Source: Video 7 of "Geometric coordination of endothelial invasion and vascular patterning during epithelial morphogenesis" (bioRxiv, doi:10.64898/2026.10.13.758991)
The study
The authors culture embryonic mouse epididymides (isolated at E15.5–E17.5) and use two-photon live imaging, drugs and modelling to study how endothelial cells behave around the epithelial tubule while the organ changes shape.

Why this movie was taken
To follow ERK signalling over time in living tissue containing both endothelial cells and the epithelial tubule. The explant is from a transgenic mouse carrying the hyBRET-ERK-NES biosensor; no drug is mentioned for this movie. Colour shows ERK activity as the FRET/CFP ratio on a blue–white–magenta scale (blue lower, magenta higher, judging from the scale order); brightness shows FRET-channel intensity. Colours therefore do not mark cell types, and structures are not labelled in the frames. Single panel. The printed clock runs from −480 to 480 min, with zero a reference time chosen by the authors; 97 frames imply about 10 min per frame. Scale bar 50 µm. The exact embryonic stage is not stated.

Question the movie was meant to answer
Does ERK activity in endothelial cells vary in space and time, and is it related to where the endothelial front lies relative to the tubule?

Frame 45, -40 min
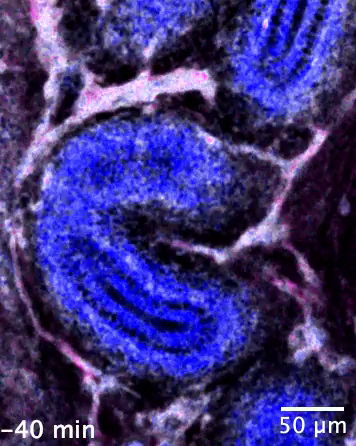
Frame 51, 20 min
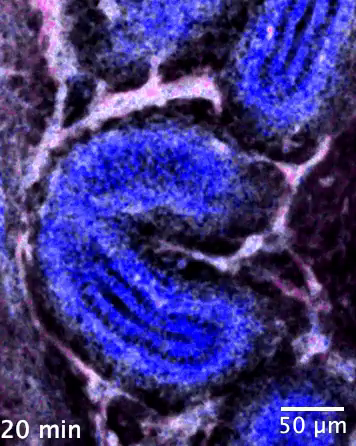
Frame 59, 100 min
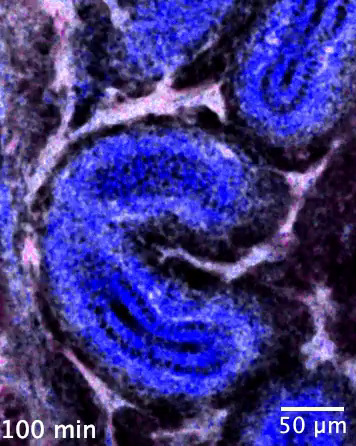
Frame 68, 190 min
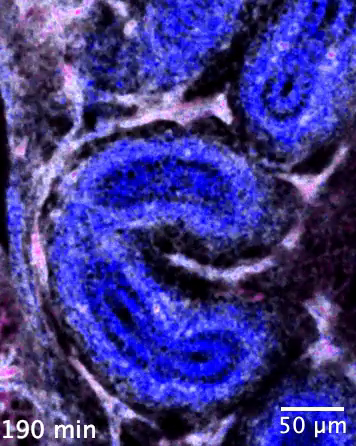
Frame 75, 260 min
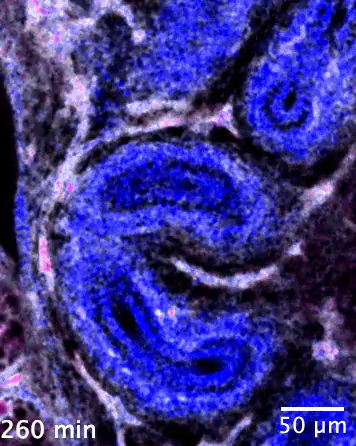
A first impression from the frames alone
ERK falls during the sprout's advance, from the rear forward, and does not recover while the front holds. Frames show the process lengthening steadily from about -90 min while shaft and junction lose ratio from about -80 min. The leading part stays near its earlier level until roughly -20 to 20 min, then also falls. The ratio stays low at 100, 190 and 260 min with the tip held. Work in other vessels links migration to higher ERK, so a fall that begins while the front is still moving is unexpected. It suggests ERK is switched off by something met on the way (position, contact, inhibitory ligand) rather than by stopping. The rear-to-tip order could be a relay between cells, or a high-ERK tip cell kept apart from quieting stalk cells. Cell identity is inferred from shape.

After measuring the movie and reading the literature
Vessel shaft's ERK falls before its tip's
In the one blood-vessel sprout that could be measured, growing into a bend of the embryonic mouse epididymis, the ERK sensor ratio falls along the shaft about 45 to 50 minutes before it falls at the tip, which drops about when growth stops; the size of the shaft-tip difference is no larger than the patchiness seen in other vessels.

As the epididymal tubule folds, a vessel sprout grows into its bend and stops short of the epithelium. The authors report that ERK activity at the front is high during approach and lower once it holds its distance. The first reader noticed that the shaft seems to fade before the tip.

Limits first. Only 1 sprout in 1 movie can be measured; no other opened movie carries the sensor over time. The shaft-tip difference, at most about 0.054, is no larger than short-lived differences between the halves of 6 of 6 other vessels (0.051 to 0.071). And the rear part does not fade in order: the neck behind the elbow hardly changes and reads higher than the shaft, while the junction drifts down slowly. So 'from the rear forward' is not confirmed as a wave.

What does hold in this sprout is timing between shaft and tip. The shaft's ratio falls from about 1.23 to 1.12, midpoint -62 min (CI -73 to -49), while the process is lengthening fastest (midpoint -64 min). The leading 16 um falls around -17 min (length). Other vessels also decline. Subtracting four of them leaves drops of 0.07 to 0.08 and moves the midpoints to -48 and +5 min, still without overlap. Leaving out the knob beside the elbow, a possible second cell, keeps the shaft's fall at -58 min. Equal-brightness pixels, background correction, path width and landmark jitter keep the order. The ratio does not recover by +470 min.

The best-supported reading is that signalling lasts longest in the leading part as the sprout changes from advance to holding. That resembles zebrafish, where tip and migrating endothelial cells have higher ERK (PMC8175085); only the shaft-before-tip timing is new. The tip's own fall fits the authors' statement that ERK loss coincides with stopping. A switch set by nearness to the tubule is disfavoured in this plane, since the leading part, closest or about equally close, falls last. Cells changing depth, ordinary patchiness and drift remain rivals. Cause, relay and cell identity are untested.

The paper reports the tip's decline and plots some decline before Stop (Figure 5H), but its stills skip the interval in question, and I found no measurement along the sprout or of non-approaching vessels. One correction to my own work: a sharp fall in a left-hand vessel came from my tracked region sliding onto a paler corner. The deciding step is raw FRET and CFP stacks of the four embryos, with shaft, tip and other vessels measured separately.

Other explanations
1. Different cells or a different depth entering the plane, about 25%. For: a knob beside the elbow merges with it, low ratio appears at the knob early, and lumens and the left tissue edge come into view. Against: with the knob region left out the shaft still falls at -58 min, and it stays bright and continuous. Needs the z-stack.
2. Ordinary patchiness that happens to look ordered, about 20%. For: reference-vessel halves differ by up to 0.051-0.071 for short periods. Against: shaft and lead each fall lastingly, with separate timing intervals.
3. Field-wide drift (bleaching, depth, culture decline) as the main cause, about 15%. For: other vessels and stroma decline. Against: 0.074 to 0.080 remains after four references, 0.057 to 0.066 after six, and the lag remains.
4. Dim-tip noise or background, about 5%. Against: matched-brightness tip bins and low-ratio flanks.
5. Distance to the tubule switching ERK off, below 10% as trigger for the order; 2D only.
6. Unequal daughters after a tip-cell division: no division was identified; untested.

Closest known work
PMC8175085 (opened), nearest: zebrafish endothelial ERK reporter. Tip cells of sprouts have higher ERK than dorsal-aorta stalk cells, migrating cells higher than non-migrating cells, and after division the tip daughter rises while the stalk daughter stays low. Same: high ERK at the leading cell and with migration. Different: nuclear single-cell reporter, fish, a division event. What is left as new is only the timing: loss in the shaft before the tip during an approach, in one mouse sprout.
PMC11225789 (opened by keyword): Apelin acts through ERK and PI3K; higher ERK in tip daughters. Same asymmetry; different organism and trigger.
PMC7935486 (abstract opening only): ERK activation waves by FRET in mouse cochlear epithelium. A travelling signal, but activation and epithelium.
Searches in checks gave no report of ERK loss passing from shaft to tip in a mouse sprout.

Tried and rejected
A first colour decode with a jump near white was replaced. Dim-pixel bias, background, path width and landmark error did not remove the order. No unusually large jump between frames. A full rear-to-tip wave was rejected. A sharp drop near -90 min in the left peripheral vessel looked like a rival, but viewing the frames shows the tracked region moving from the magenta vessel to a paler corner while the vessel itself stays magenta; I withdraw it as evidence of a real drop. The epithelium was not used as a drift control because it sits near the colour-scale floor. Reference regions are small and hand-tracked, so their halves are a rough null.

